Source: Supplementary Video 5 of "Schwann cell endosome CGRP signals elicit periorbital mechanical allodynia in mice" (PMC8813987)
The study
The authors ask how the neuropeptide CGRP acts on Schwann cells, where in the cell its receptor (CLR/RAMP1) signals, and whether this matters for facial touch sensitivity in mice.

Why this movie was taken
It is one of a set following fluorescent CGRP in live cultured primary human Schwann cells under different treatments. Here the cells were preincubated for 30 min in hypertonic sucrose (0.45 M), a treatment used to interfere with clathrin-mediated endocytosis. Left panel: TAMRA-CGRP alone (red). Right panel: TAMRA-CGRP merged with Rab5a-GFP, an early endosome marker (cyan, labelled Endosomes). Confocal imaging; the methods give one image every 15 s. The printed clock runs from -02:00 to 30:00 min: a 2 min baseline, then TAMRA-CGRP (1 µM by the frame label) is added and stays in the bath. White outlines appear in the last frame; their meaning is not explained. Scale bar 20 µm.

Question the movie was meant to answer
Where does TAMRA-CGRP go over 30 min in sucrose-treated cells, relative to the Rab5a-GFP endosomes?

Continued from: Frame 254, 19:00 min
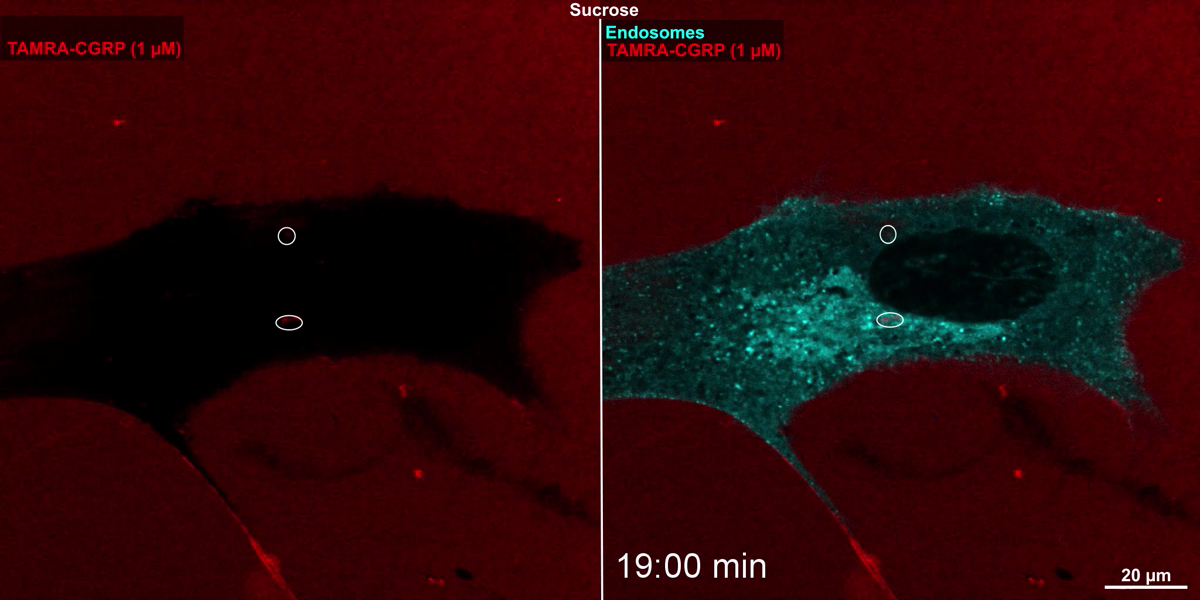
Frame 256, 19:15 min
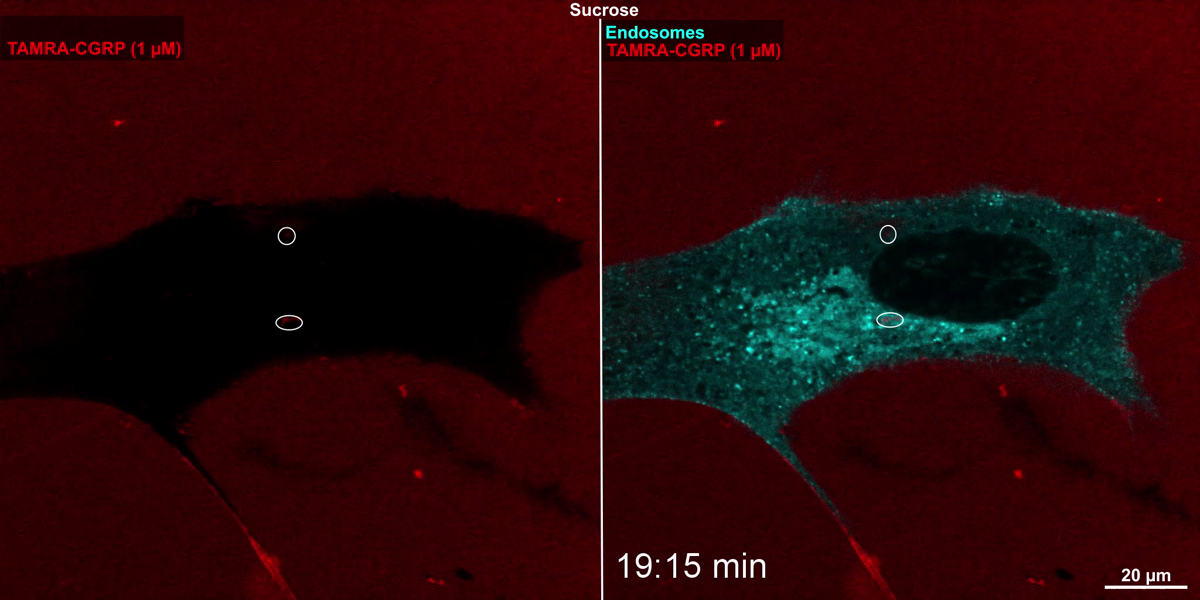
The Schwann cell is still not moving detectable CGRP into its Rab5a endosomes. Over these 15 seconds the cell interior stays dark, and the juxtanuclear cluster and peripheral puncta keep their layout. This agrees with impaired clathrin uptake but adds little new evidence. Bath TAMRA dips by about a tenth, and the Rab5a strands over the nucleus, the TAMRA speck beside them and the haze over the thin cell end all weaken with it, so a small downward focus shift explains the change better than loss of peptide.

The juxtanuclear TAMRA mark keeps its place and short curved shape, and holds its brightness through that dip at about twice the level of the bath. A narrow pocket holding only medium should look dimmer than its source, so peptide is probably bound to the pocket's membrane or held in a slow, Rab5a-poor vesicle. The fainter outlined site is essentially unchanged.

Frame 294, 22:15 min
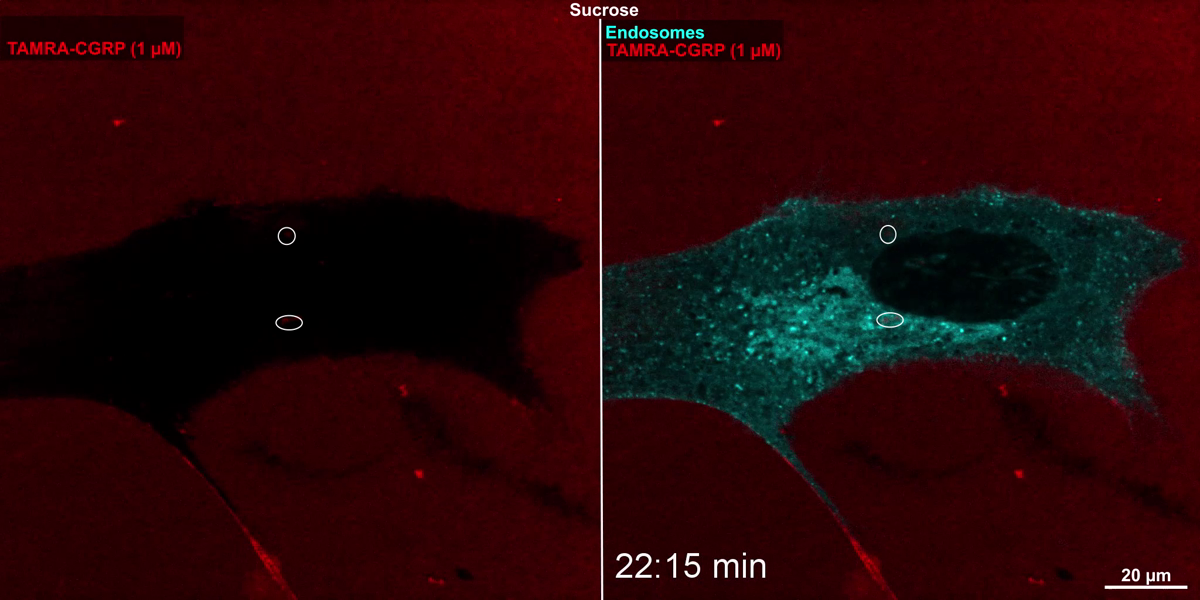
The Schwann cell still loads no visible build-up of CGRP into its Rab5a endosomes, now more than eleven minutes after peptide became plentiful around it. Uptake that was merely slowed should have left a growing number of labelled puncta by now, so the empty endosomes favour sustained inhibition. That fits sucrose disabling clathrin pits, though sparse receptors or weak signal remain possible.

The juxtanuclear TAMRA mark holds its place and curved shape, more like a fixed membrane pocket than a travelling endosome, but loses roughly a third of its brightness, gradually and mostly before 21:45. Bleaching, a small height change or slow loss of bound peptide could each do this; no labelled vesicle is seen leaving it.

The other sites follow focus. The outlined spot between nucleus and margin sharpens around 20:00 while the Rab5a strands over the nucleus and the faint specks over the cell body are weakest, then fades by 22:15 as those return. In the last 30 seconds deposits near the cell's far end also weaken and haze appears over the thin cell tips, which points to a slightly higher section. The Rab5a compartment keeps its juxtanuclear cluster and peripheral scatter, so there is no sign of endosome loss.

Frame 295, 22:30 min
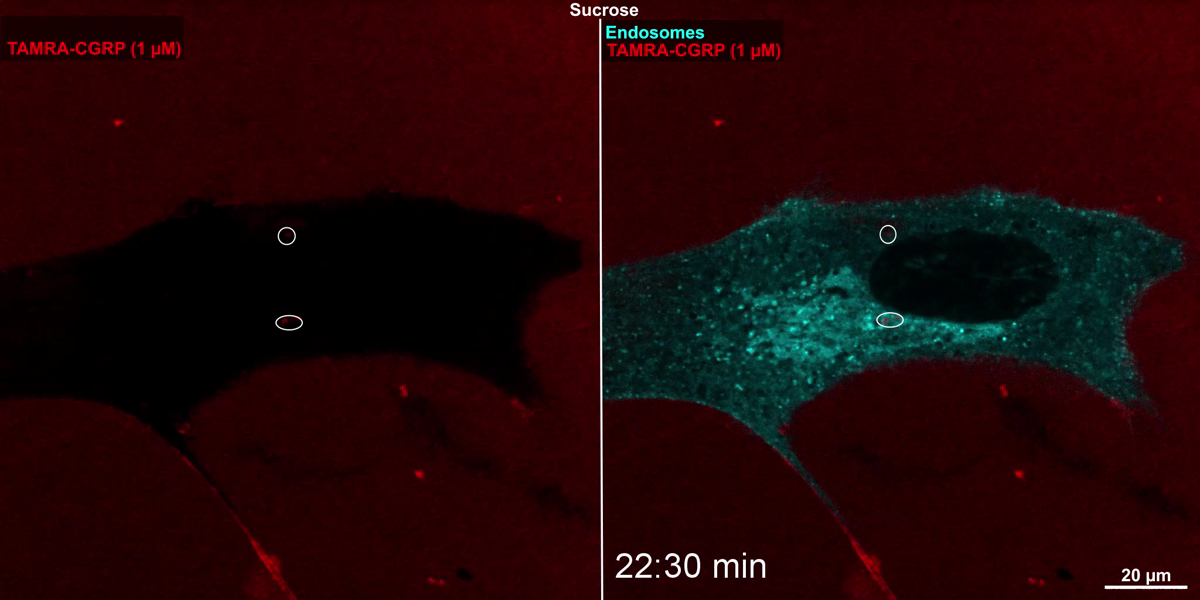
The Schwann cell still delivers no detectable CGRP to its Rab5a endosomes, and what changes in these 15 seconds is mostly a reversal of the last interval. Peptide deposits reappear along the margin near the cell's far end, the haze over the thin parts of the cell recedes, and the Rab5a-GFP strands across the nucleus dim, as does the TAMRA speck beside them. Binding or uptake would not be expected to undo and redo itself this quickly in several places, so this supports a small focus shift that is now returning. Bath TAMRA drops by about 15% in the same step, so its waver is probably largely focus too.

The juxtanuclear TAMRA mark brightens slightly in the same place even as the bath dims. Part of its earlier fading was therefore probably a height effect. Outshining a dimmer bath again suggests bound peptide or a slow, Rab5a-poor vesicle rather than free medium alone. The other outlined site also brightens by about a quarter, as it has before when the nuclear strands dim, and the Rab5a compartment keeps its layout.

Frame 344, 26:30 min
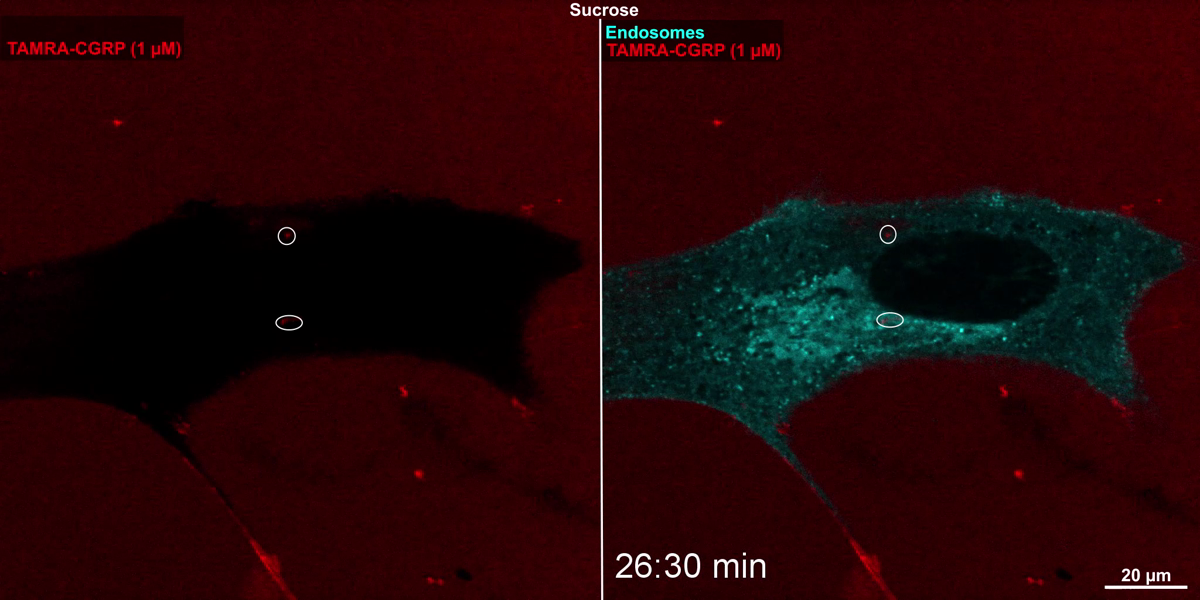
The Schwann cell still keeps CGRP out of its Rab5a endosomes after roughly 16 minutes of abundant peptide. No labelled puncta accumulate in the juxtanuclear cluster or periphery, which extends the case for sustained inhibition of clathrin uptake without excluding sparse receptors.

The outlined site between nucleus and margin is a compact TAMRA spot at 23:00, loses about half its brightness from about 24:15 to 25:15, and is clear again by 26:30, brighter than the bath. It is faint when the Rab5a-GFP strands across the nucleus, the bath and the haze over the thin cell end are strongest, and returns as they dim and peptide deposits sharpen along the far margin and at the base of the thin process. The faint specks over the cell body and nucleus do the reverse. This pattern fits focus moving between cell levels, so the spot probably lies near the underside, beside the substrate-level deposits, and the specks higher up, rather than any being new cargo. Unlike the diffuse patch beside it, a recurring compact spot that outshines the medium suggests peptide bound in a membrane pocket, or a stationary vesicle.

The juxtanuclear mark persists in place, also brighter than the bath and still without clear Rab5a overlap.

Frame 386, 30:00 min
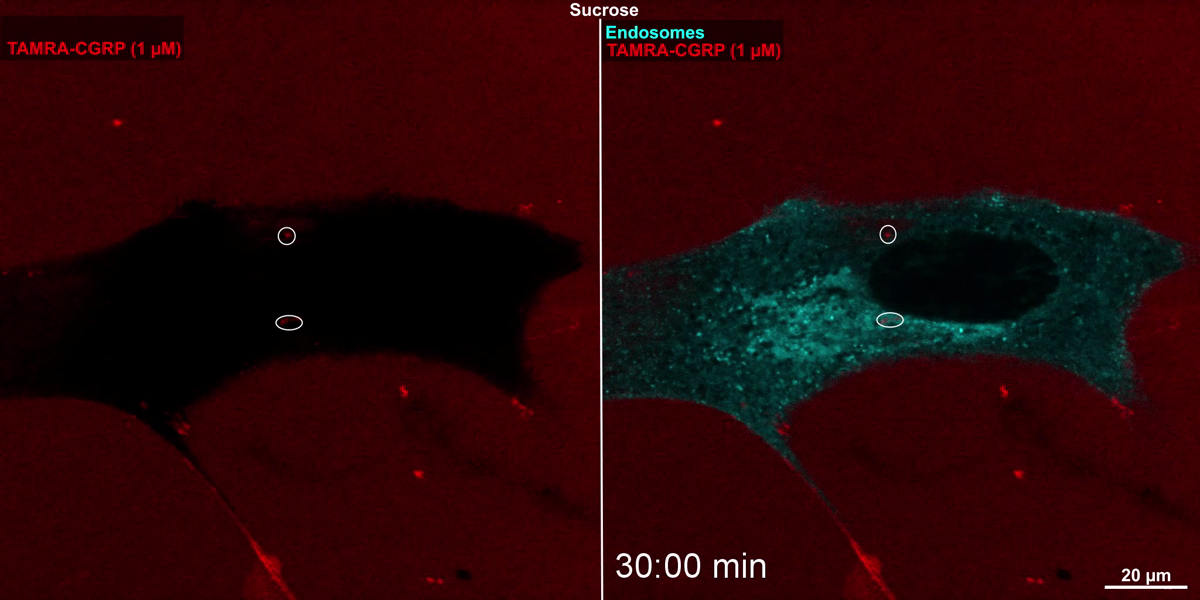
The Schwann cell ends the recording without visibly loading CGRP into its Rab5a endosomes, after about 19 minutes of abundant peptide. Only about three TAMRA spots stand out in the dark cell interior, including the outlined juxtanuclear mark, whereas the vehicle-treated companion movie shows more than 100 after a similar exposure, over nine in ten of them overlapping Rab5a. The best reading is sustained inhibition of uptake, probably clathrin-dependent, with no large alternative route filling the cell. Sucrose has wider osmotic effects, however, and one cell per condition leaves sparse receptors or different imaging settings possible.

Both outlined TAMRA sites persist in place without clearly matching Rab5a puncta, and both are now nearly twice as bright as the bath. The spot between nucleus and margin, which stays visible throughout, brightens by under a fifth since 26:30, about as much as the bath, with diffuse haze strengthening beside it. The Rab5a strands over the nucleus stay dim while deposits at the far margin and process base stay sharp, so the section probably has settled near the cell's underside, which would keep this spot in view. Peptide bound at a membrane pocket where the cell is thin fits, although a stationary vesicle remains possible. An acid wash, which strips surface-bound peptide, could separate these. The thin-process streak still outshines the bath, so peptide can bind or adsorb outside without visible delivery inside.

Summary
CGRP normally acts through CLR/RAMP1. In other cell types, the occupied receptor enters clathrin-coated pits and reaches Rab5a early endosomes within minutes. Hypertonic sucrose is expected to disrupt the clathrin lattice, leaving peptide outside. At -02:00 this Schwann cell is spread, with peripheral Rab5a puncta and a juxtanuclear cluster. Peptide is undetectable, in the medium too, until about 10:00, then spreads across the field and floods it by 11:45, probably through late mixing, so strong exposure lasts about 19 minutes rather than 30. Bath TAMRA peaks near 12:30, falls, then wavers; the wavering follows the Rab5a strands over the nucleus and the haze over thin cell parts, so it is probably largely focus. Throughout, the membrane excludes peptide and the cell stands out as a dark silhouette. Peptide concentrates along the distal thin process and in deposits at the margins, probably by receptor binding or nonspecific adsorption. Two internal marks, outlined from about 13:15, stay in place. The juxtanuclear one brightens to about twice the bath near 18:45, then partly fades; the other comes and goes with focus and is brightest near the end. A few fainter, fixed specks appear and vanish in the opposite phase. The Rab5a compartment keeps its layout to 30:00, though its signal falls by about half, probably mainly from bleaching.

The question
TAMRA-CGRP stays almost entirely outside this cell, in the medium and in deposits along the thin process and margins, with no visible build-up in Rab5a endosomes. The 11:00 frame shows exclusion as peptide arrives; 14:45, 22:15 and 30:00 show it persisting. The two outlined marks do not clearly match Rab5a puncta. In the paper's vehicle-treated companion movie, TAMRA spots overlapping Rab5a multiply to about 100 after a similar exposure, against a handful of spots of any kind in this cell's dark interior.

The movie answers clearly where detectable peptide goes in this cell. With the vehicle movie it supports inhibited uptake, but only partly shows that a clathrin block is the cause: there is one cell per condition, peptide arrives late here, and imaging settings may differ. Sparse receptors or wider osmotic effects could also leave endosomes dark, and bright medium could hide a faint bound rim.

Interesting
First, the distal thin process holds TAMRA brighter than the bath from its first appearance around 10:00 to 30:00. Receptors may concentrate there, or peptide may simply adsorb, as it does on specks away from the cell. Binding or adsorption is likely; receptor enrichment is a guess. Competition with excess unlabelled CGRP or a CLR/RAMP1 antagonist, plus RAMP1 staining, would test it.

Second, the two internal marks stay at fixed places in Rab5a-poor cytoplasm and can outshine the bath, so free medium alone cannot explain them. They could be membrane pockets holding bound peptide or stationary vesicles lacking Rab5a. I lean moderately toward pockets, because the juxtanuclear mark appeared together with the bath. Acid wash, z-stacks, and membrane and caveolin markers would separate these.

Third, the Rab5a compartment keeps its juxtanuclear cluster after an hour in sucrose. Its brightness halves, but puncta lose only about a tenth of their contrast against their surroundings, so bleaching is likelier than wholesale loss of Rab5a from membranes. Pre-existing or recycling membrane may sustain it. Untreated cells imaged identically in z-stacks, with transferrin uptake and endogenous EEA1 staining, would test this.

